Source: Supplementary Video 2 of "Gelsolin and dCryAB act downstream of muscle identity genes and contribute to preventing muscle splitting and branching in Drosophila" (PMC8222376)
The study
The authors profile translated mRNAs in subsets of embryonic Drosophila muscles, select genes for actin-interacting proteins, including Gelsolin (Gel), and test what they do in the lateral transverse (LT) body wall muscles, LT1 to LT4.

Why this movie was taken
To follow LT muscle formation in living embryos. It is most likely a Gel9.3 mutant (small insertion, premature stop codon) carrying Lms>LifeAct-GFP; the other video would then be the Lms>LifeAct-GFP control. The caption gives no genotype, so this is inferred from file order and text. Green is LifeAct-GFP, which labels filamentous actin, driven in LT muscles by Lms-Gal4. Single panel, apparently a 3D view of a confocal stack (Leica SP8, Imaris), filmed at 21 °C around mid-embryogenesis. Stacks were taken every 3 min for 3 to 4 h. No clock or scale bar is visible in the first and last frames; the file contains repeated frames.

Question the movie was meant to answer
How do the shape, number and actin distribution of the LT muscle fibres change over time in this embryo?

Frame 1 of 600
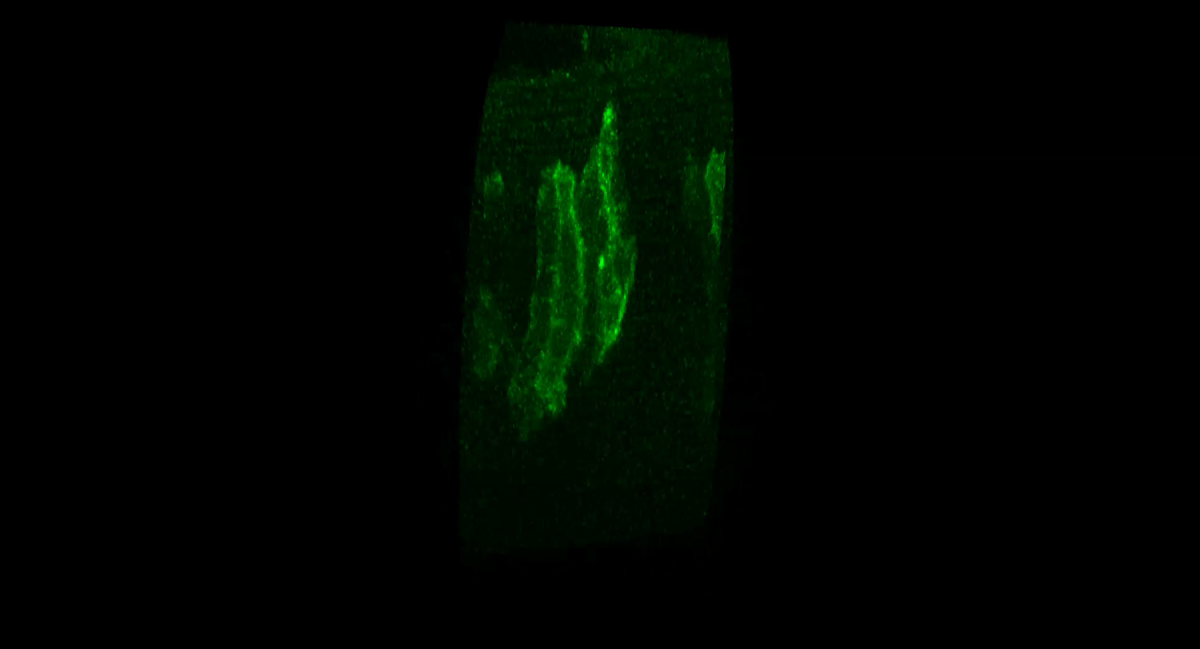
The lateral transverse (LT) muscles are four neighbouring body wall fibres, LT1 to LT4, in each abdominal hemisegment. Each is a syncytium: a founder cell fuses with fusion-competent myoblasts, elongates dorsoventrally, then anchors its two ends to epidermal tendon cells. Actin supports each step, in fusion sites, the cortex, the exploring tips and later the sarcomeres. Gelsolin is known to sever and cap actin filaments, so this embryo, probably a Gel9.3 mutant, tests whether fibres keep their shape and number when filament turnover is disturbed.

Here the LT myotubes of one hemisegment have already elongated and lie side by side, with parts of neighbouring sets at the edges. LifeAct-GFP concentrates along their borders and at several ends, leaving dimmer interiors, so F-actin is mainly cortical and no striated myofibrils are resolved. The fibres look like two closely apposed pairs, but the borders between partners are too indistinct for a firm count of four. One myotube tapers to an actin-rich point while its neighbours end bluntly, suggesting that the ends are still being shaped; attachment itself is not labelled. A compact actin focus within one pair could be a fusion site, a contact or a local aggregate. Irregular outlines alone cannot yet be blamed on Gelsolin loss.

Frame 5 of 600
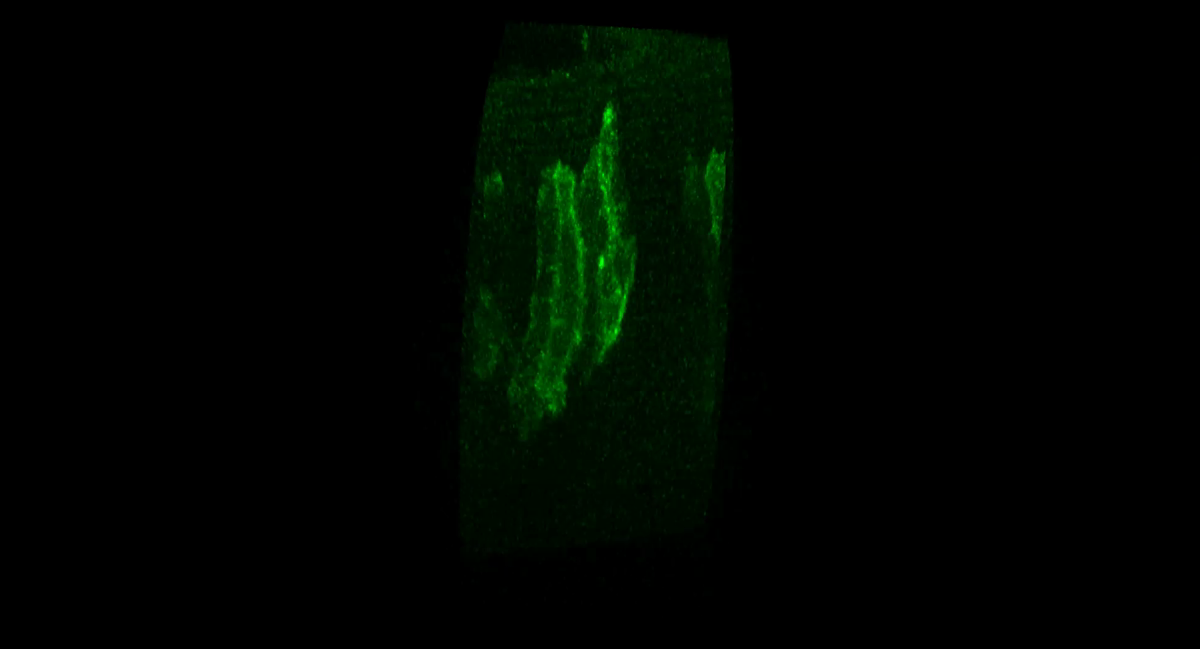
The LT myotubes do not visibly change over this interval: their tips, borders and cortical F-actin stay as they were, and the compact actin focus in one pair neither grows nor dissolves. This stillness is not evidence that the actin is stable. A 3 to 4 h recording at one stack every 3 min yields only about 60 to 80 time points, so with 600 frames in the file, these few are probably repeats of a single stack, with little or no developmental time passing.

The focus therefore remains unexplained. In other Drosophila work, actin foci at myoblast fusion sites typically last from several minutes to about half an hour, so its persistence or loss over later stacks would help to separate a fusion site from a longer-lived aggregate. Nothing here yet bears on fibre number or on loss of Gelsolin.

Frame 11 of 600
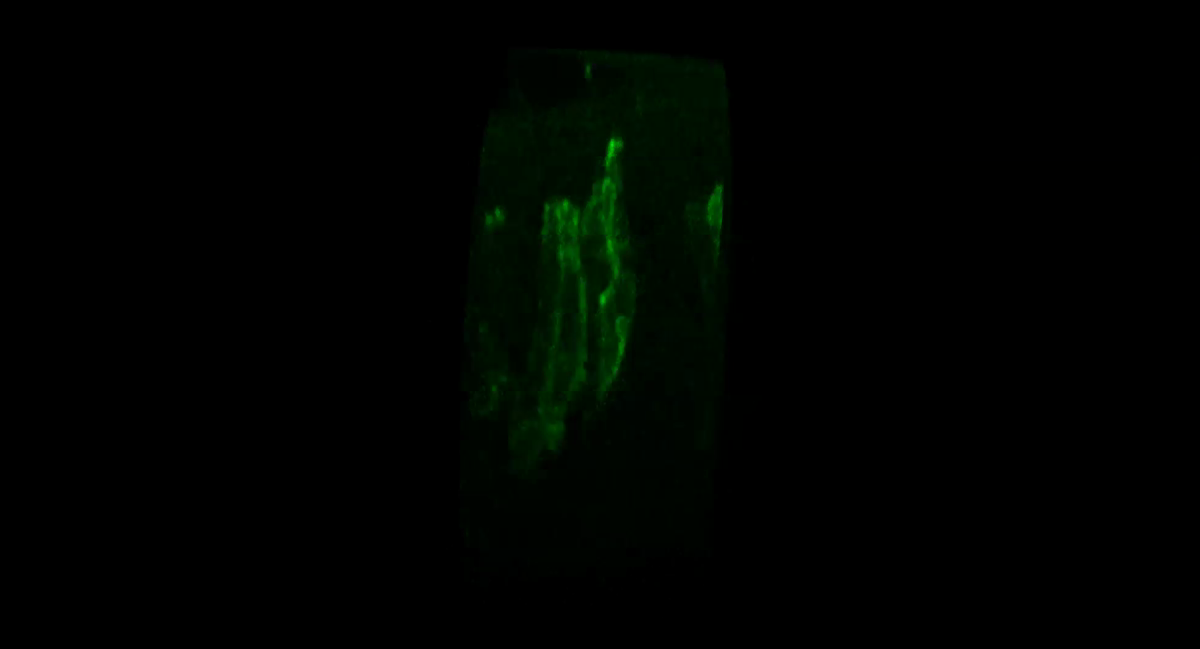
The LT myotubes keep their length and arrangement while their cortical F-actin appears to be remodelled, most clearly at the ends. The set is displaced as a block, tips and lower ends by the same amount, so the embryo or view has shifted and the fibres have neither migrated nor shortened. The tapered myotube tip now ends in a compact, slightly hooked actin cap, and the blunt pair carries several actin-rich points with a patch across its upper third. Local filament assembly and disassembly at exploring ends probably explains this, but smoother, dimmer rendering could alter fine texture, and the overall dimming should not be read as actin loss.

The actin focus persists in the same place relative to its neighbours, now continuous with a border. The change appears to span one new stack, about 3 min, too short to separate fusion site from aggregate. Changing tips show that this actin is not frozen, even if Gelsolin is missing, and fibre number shows no clear change.

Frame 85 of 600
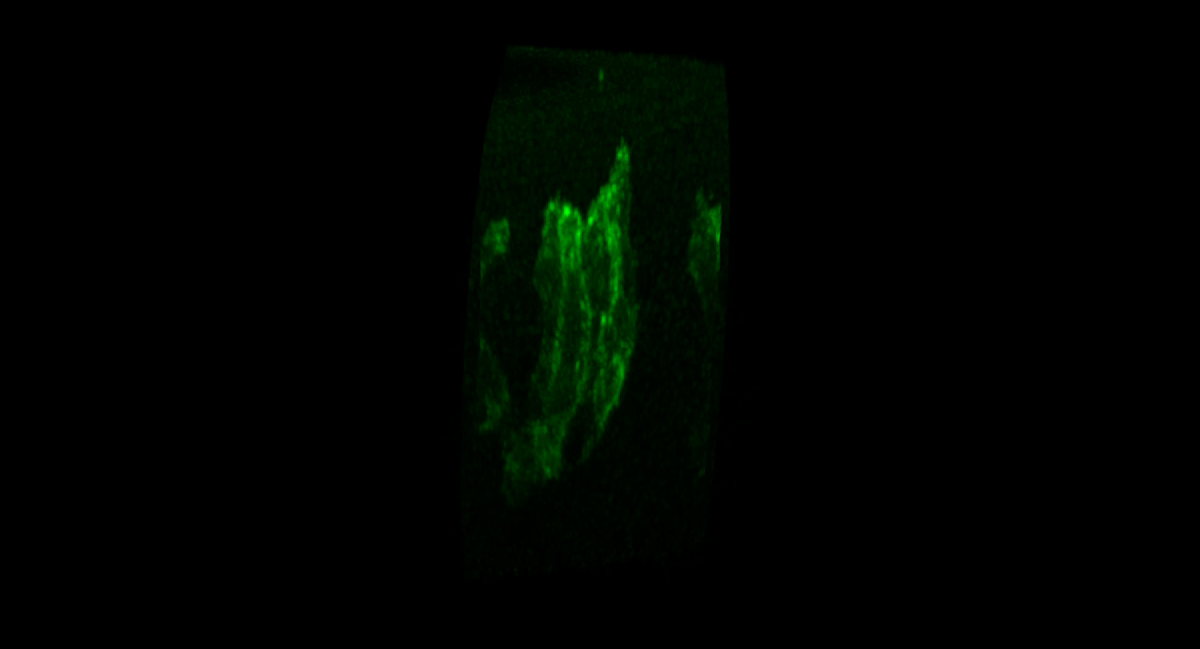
The LT myotubes keep reshaping their ends while cortical F-actin remains dynamic along their length. Fine, changing spikes appear at the blunt dorsal ends and shorten again. The tapered myotube loses its hooked cap, puts out a brief side projection, then returns to a point. These are probably filopodia exploring the epidermis for tendon cells, so protrusion still works if Gelsolin is missing. The dorsal tips barely advance, whereas the ventral ends reach slightly further, suggesting modest elongation, though brighter signal reveals faint ends better.

The outer myotube of the blunt pair bulges sideways, perhaps from added myoblasts, but no fusion is seen. LifeAct-GFP also rises throughout; continued reporter build-up could cause this without more F-actin.

The actin focus shrinks from a hooked mass to a small punctum but is still present about 27 min after the first stack, at 3 min per stack. Fusion foci in other Drosophila work last about 9 to 25 min (PMC4546610) and form in the fusion-competent myoblast (PMC8834112), which Lms is not expected to label before fusion. A remodelled contact or cortical patch of the myotube is therefore likelier than a fusion site. Two pairs persist, without clear fibre gain or loss.

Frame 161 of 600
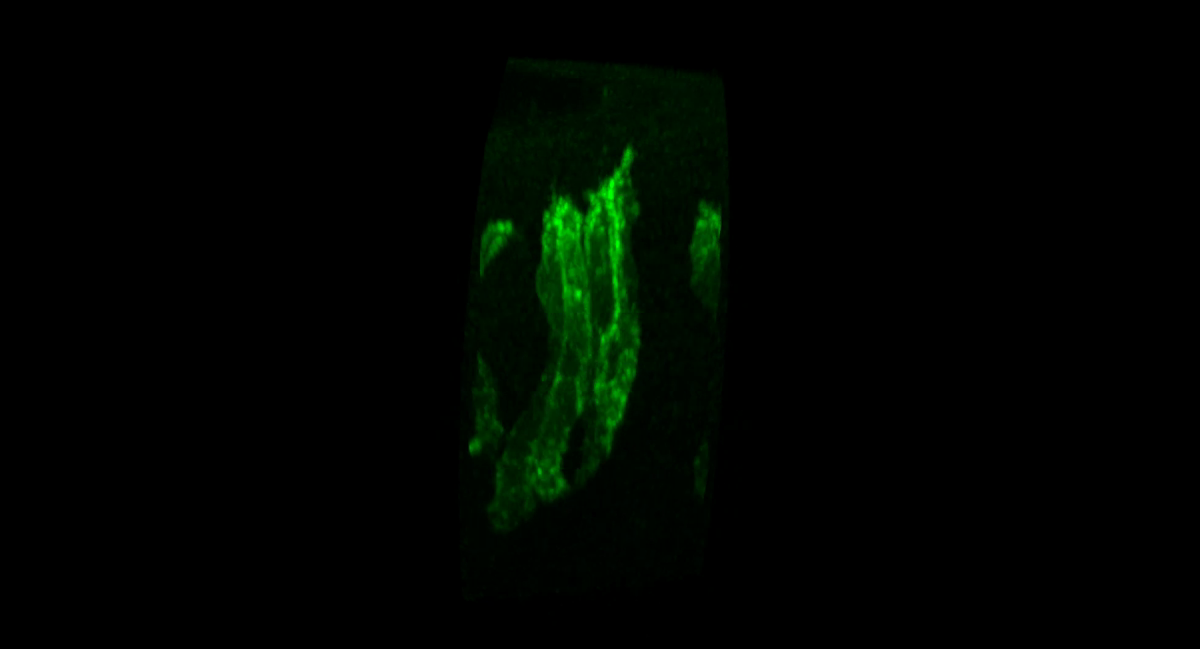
The LT myotubes continue to elongate, the blunt pair by about 15% in some 27 min. Growth appears to involve both ends: its ventral ends extend further and become richer in F-actin, and its dorsal ends gain on the tapered tip, although a change in tilt could alter such relative positions. The tapered tip itself gains little and briefly splays before narrowing again. Dorsal ends still put out short spikes, so exploration continues.

A new actin accumulation forms along the inner border of the blunt pair. It first appears as a beaded patch, then seems to link by a strand to the neighbouring pair, and ends as a compact focus without the strand. This is probably a transient contact between myotubes; no myoblast entry is visible, and overlap in projection could mimic the link.

The earlier focus did not simply fade: its punctum re-brightens, then blends into the now more continuous actin-rich border. That further weakens the fusion-site reading and favours a lasting, remodelled contact.

The outer myotube's bulge persists with an actin-poor interior, perhaps holding nuclei. Two pairs remain, and nothing yet identifies a Gelsolin-specific defect.

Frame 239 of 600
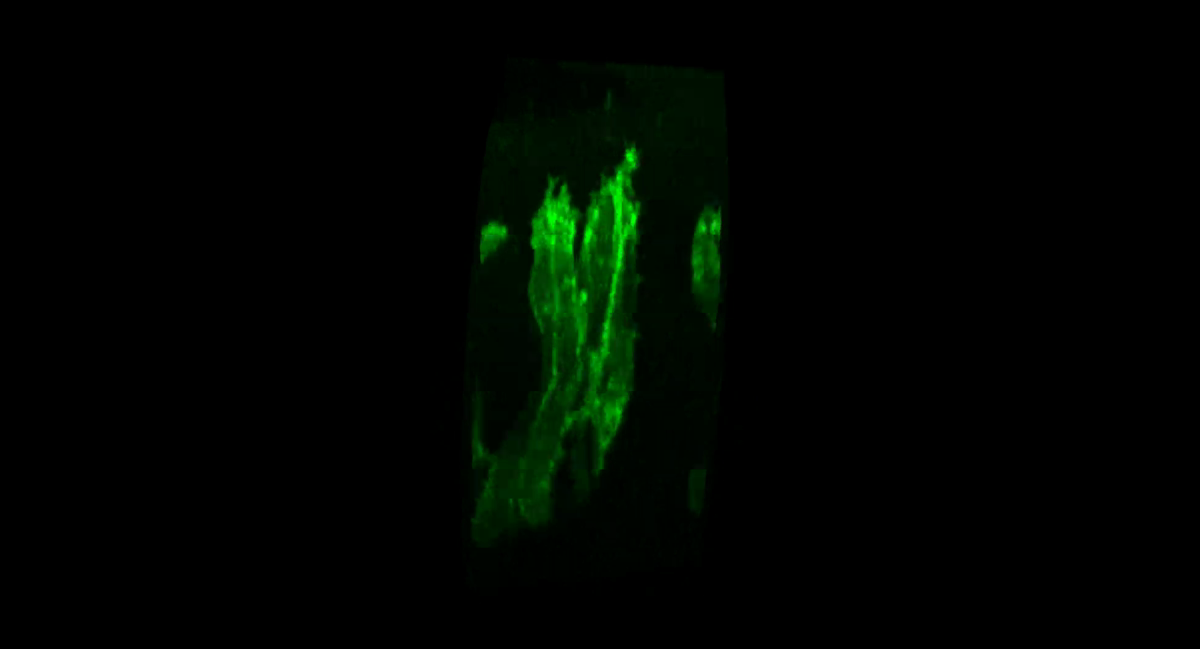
The LT myotubes are now shaping their ends more than lengthening. At the blunt pair's dorsal end, two spikes grow out above an actin-rich zone and persist with changing length, probably for about 20 min. They outlast the earlier brief spikes, perhaps because filopodia are being stabilised by tendon cells or matrix. The tapered tip rounds into an actin-rich knob on a narrow neck while advancing little, which could mean early anchorage or stalled exploration. Its partner extends a side branch below the tip, then largely withdraws it.

The previous focus disperses quickly, and a short oblique actin streak comes and goes within the blunt pair. This turnover argues against stable aggregates, but no myoblast entry identifies fusion.

The tapered pair's actin-rich shared border straightens and its brighter ventral end narrows to a point, while the cleft between pairs opens dorsally. Coarse compression makes the ventral dimming unreliable. Two pairs remain, and ends still remodel even if Gelsolin is absent.

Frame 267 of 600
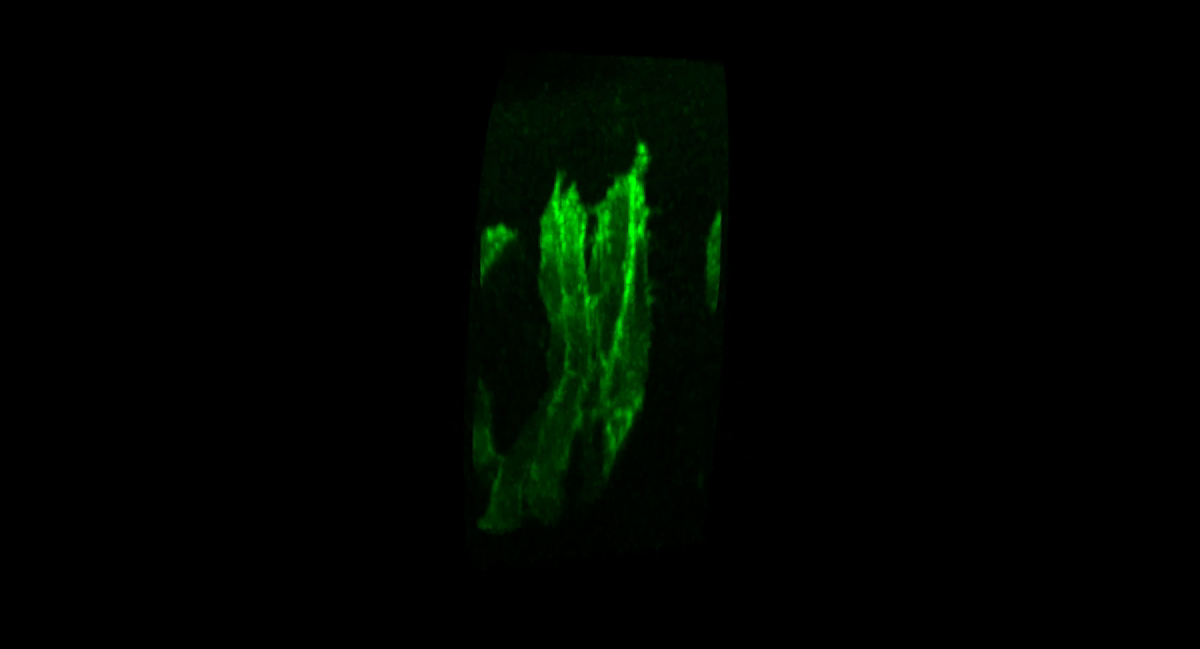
The LT myotubes hold their overall length while F-actin is redistributed towards borders and ends. In the blunt pair, the dense dorsal actin zone gives way to a clearer longitudinal border, with a tapered end on either side. The two spikes I read as filopodia are therefore probably the leading ends of the two partner myotubes, perhaps each carrying fine protrusions. Their persistence fits ends settling near attachment sites, although tendon cells are unlabelled.

The tapered myotube's dorsal knob tilts and lengthens slightly without a clear advance, while its pair's ventral point extends modestly, outlined by actin around a dimmer interior. Short side spikes come and go along this pair's outer edge, so lateral exploration continues.

Between the pairs, the compact focus is replaced by paired puncta and then a branched strand within about 10 min. This suggests changing contacts, but no fusion is visible. Sharper borders support two fibres in the blunt pair; no fibre is clearly gained or lost.

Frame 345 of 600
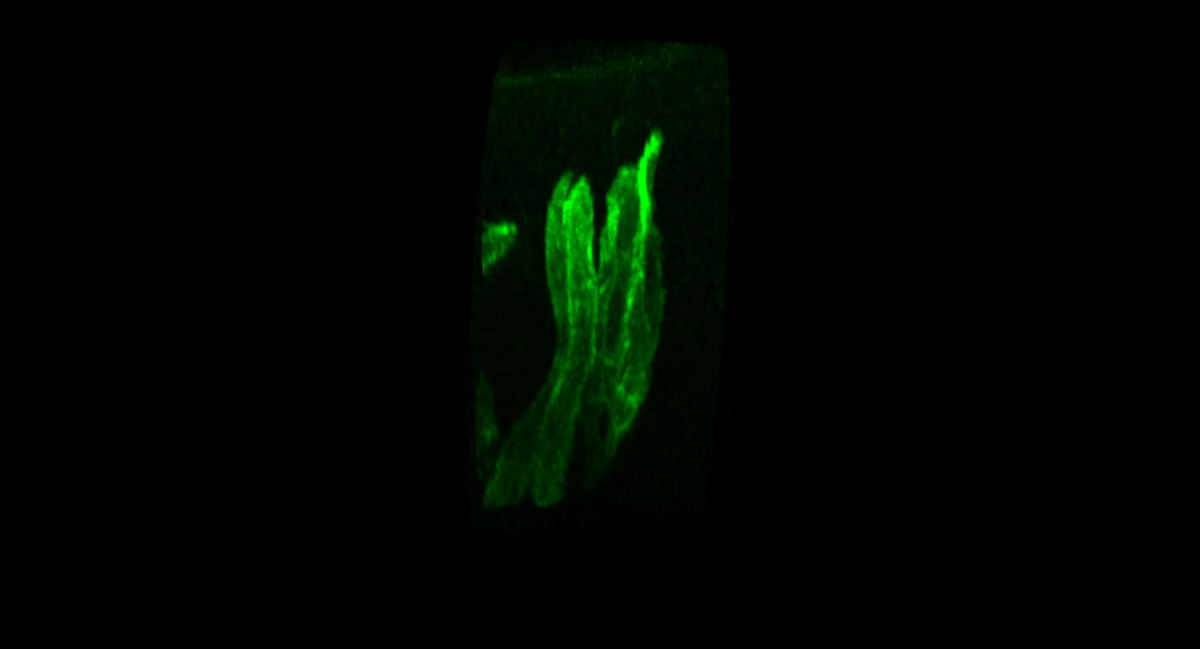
The LT myotubes seem to be moving from exploration toward settled, smoother shapes. Early on, the tapered neck still sends out a long, thin side process for a few minutes, probably a filopodium; it and the blunt pair's fine spikes then disappear. A cleft deepens between the blunt pair's two tapered dorsal ends, strengthening the reading of two partner myotubes. Their ventral ends also become distinct, rounded lobes. In other LT muscles, filopodia are suppressed by integrin signalling as attachments form (PMC6127725), so reduced protrusion fits early anchorage, but could also mean stalled exploration.

In the tapered pair, F-actin concentrates into a thick cable along the dorsal neck, while the shared border below it becomes more broken. This may reinforce an end coming under tension, although overlapping fibres could brighten it. On this pair's outer edge, a small actin-rich knob lasts roughly 10 to 15 min, then gives way to a smooth, bulging contour. It is probably a retracted protrusion: an unfused myoblast should not yet carry the Lms-driven label.

The blunt pair looks slightly shorter, but embryo tilt could explain this without contraction. Neither fibre loss nor a clear Gelsolin-specific defect is visible.

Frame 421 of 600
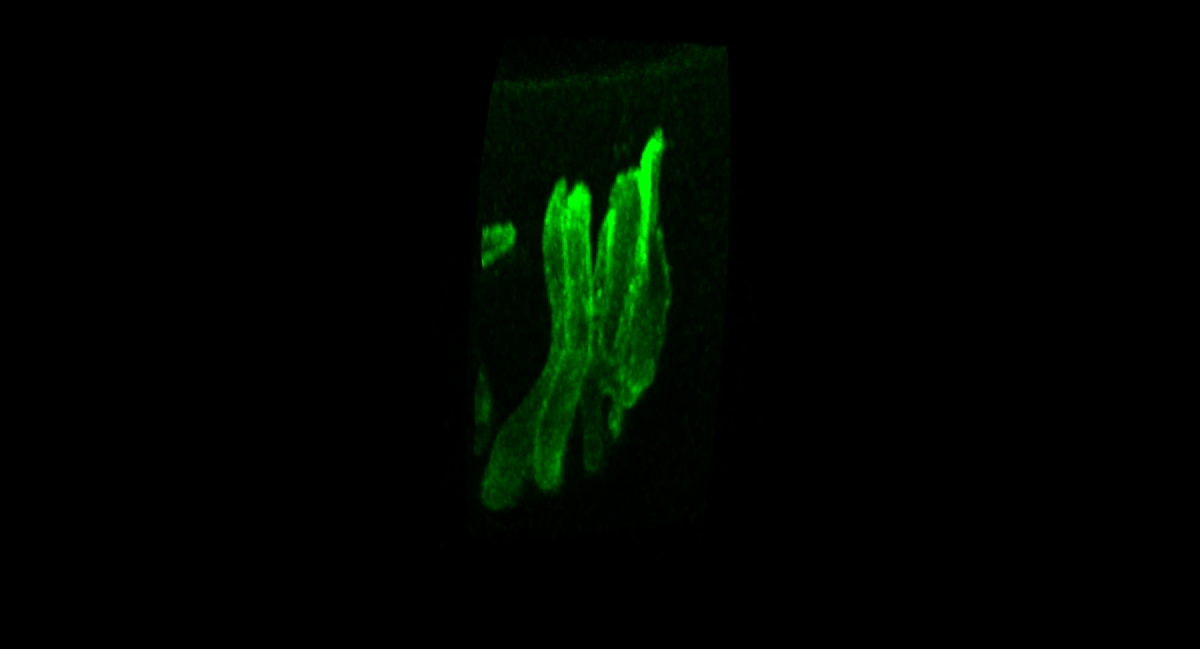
The LT myotubes are separating further from one another as F-actin grows more compact at particular dorsal ends. In the blunt pair, the inner partner builds a dense actin cap while the outer one stays dimmer, and the cable in the tapered neck thickens. With the tips barely advancing, this fits ends reinforcing probable attachment sites, although stalled ends that keep accumulating actin would look similar. Mid-fibre LifeAct-GFP brightens by a similar proportion, so part of the gain is probably general reporter build-up.

Ventrally, the blunt pair's ends round into smooth lobes and a dim, finger-like end becomes distinct beside them. The tapered pair's ventral point shortens and becomes hooked late in the interval, as its outer bulge rounds off above it. This could be end retraction or a change in tilt.

My "tapered pair" may be too simple: an actin-lined edge ends in its own point below the broad shoulder, and the outer bulge looks partly separate. Overlapping fibres, a split fibre or an extra one remain possible, so neither a firm count nor a Gelsolin-specific defect follows.

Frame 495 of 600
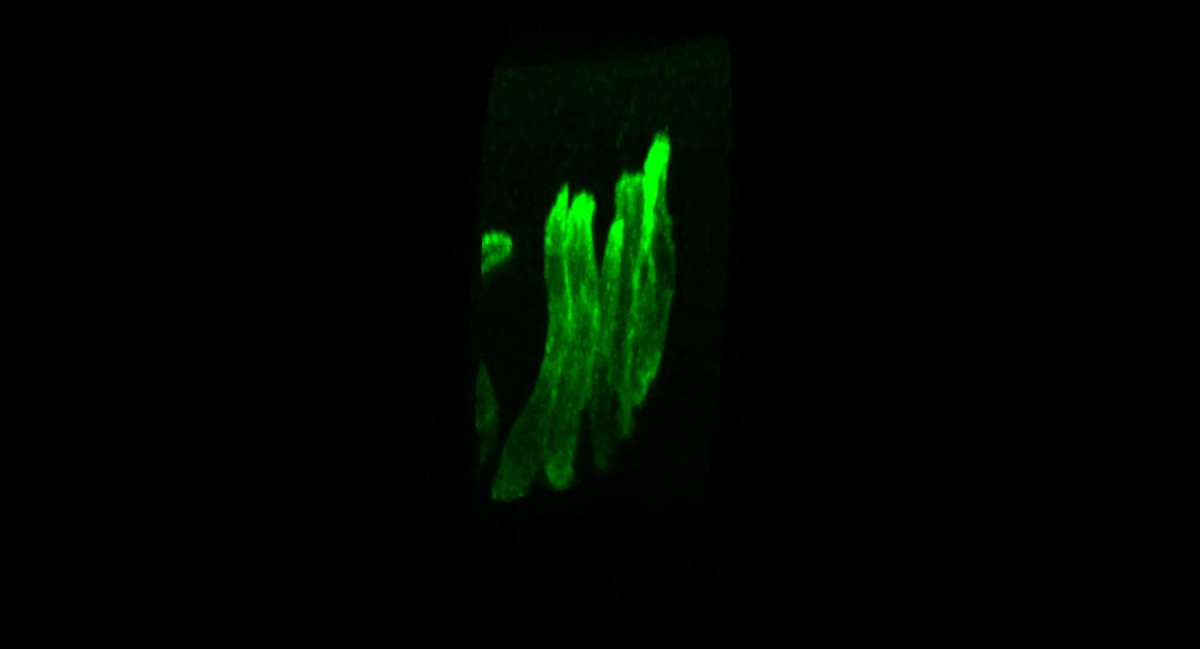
The LT myotubes keep compact F-actin caps at their dorsal ends while hardly advancing, which fits probable attachment sites being reinforced, although stalled tips remain possible. LifeAct-GFP rises at mid-fibre too and the caps approach display saturation, so their true enrichment cannot be judged. In the blunt pair, the inner partner keeps its dense cap and its neighbour sharpens to a narrow point. The tall tapered myotube's cable thickens into a broad cap, then in the last third of the interval forks below the neck around a dim gap. One fibre could be splitting, but overlap is at least as likely: in the paper's other movie, probably the control, a tall narrow fibre likewise crosses beside its neighbour and widens into an actin-poor outer body.

The actin-lined edge beside the broad shoulder develops its own compact knob, then a conical tip. It appears to continue toward the dim ventral finger, so it is probably a separate short fibre or branch. My two-pair description therefore no longer holds: about five dorsal and five ventral ends are visible, against four expected fibres and four in the other movie. An extra or split fibre could reflect Gelsolin loss, but the projection leaves end-to-end continuity unproven.

The hooked ventral point straightens without continued retraction, so its earlier bend was transient.

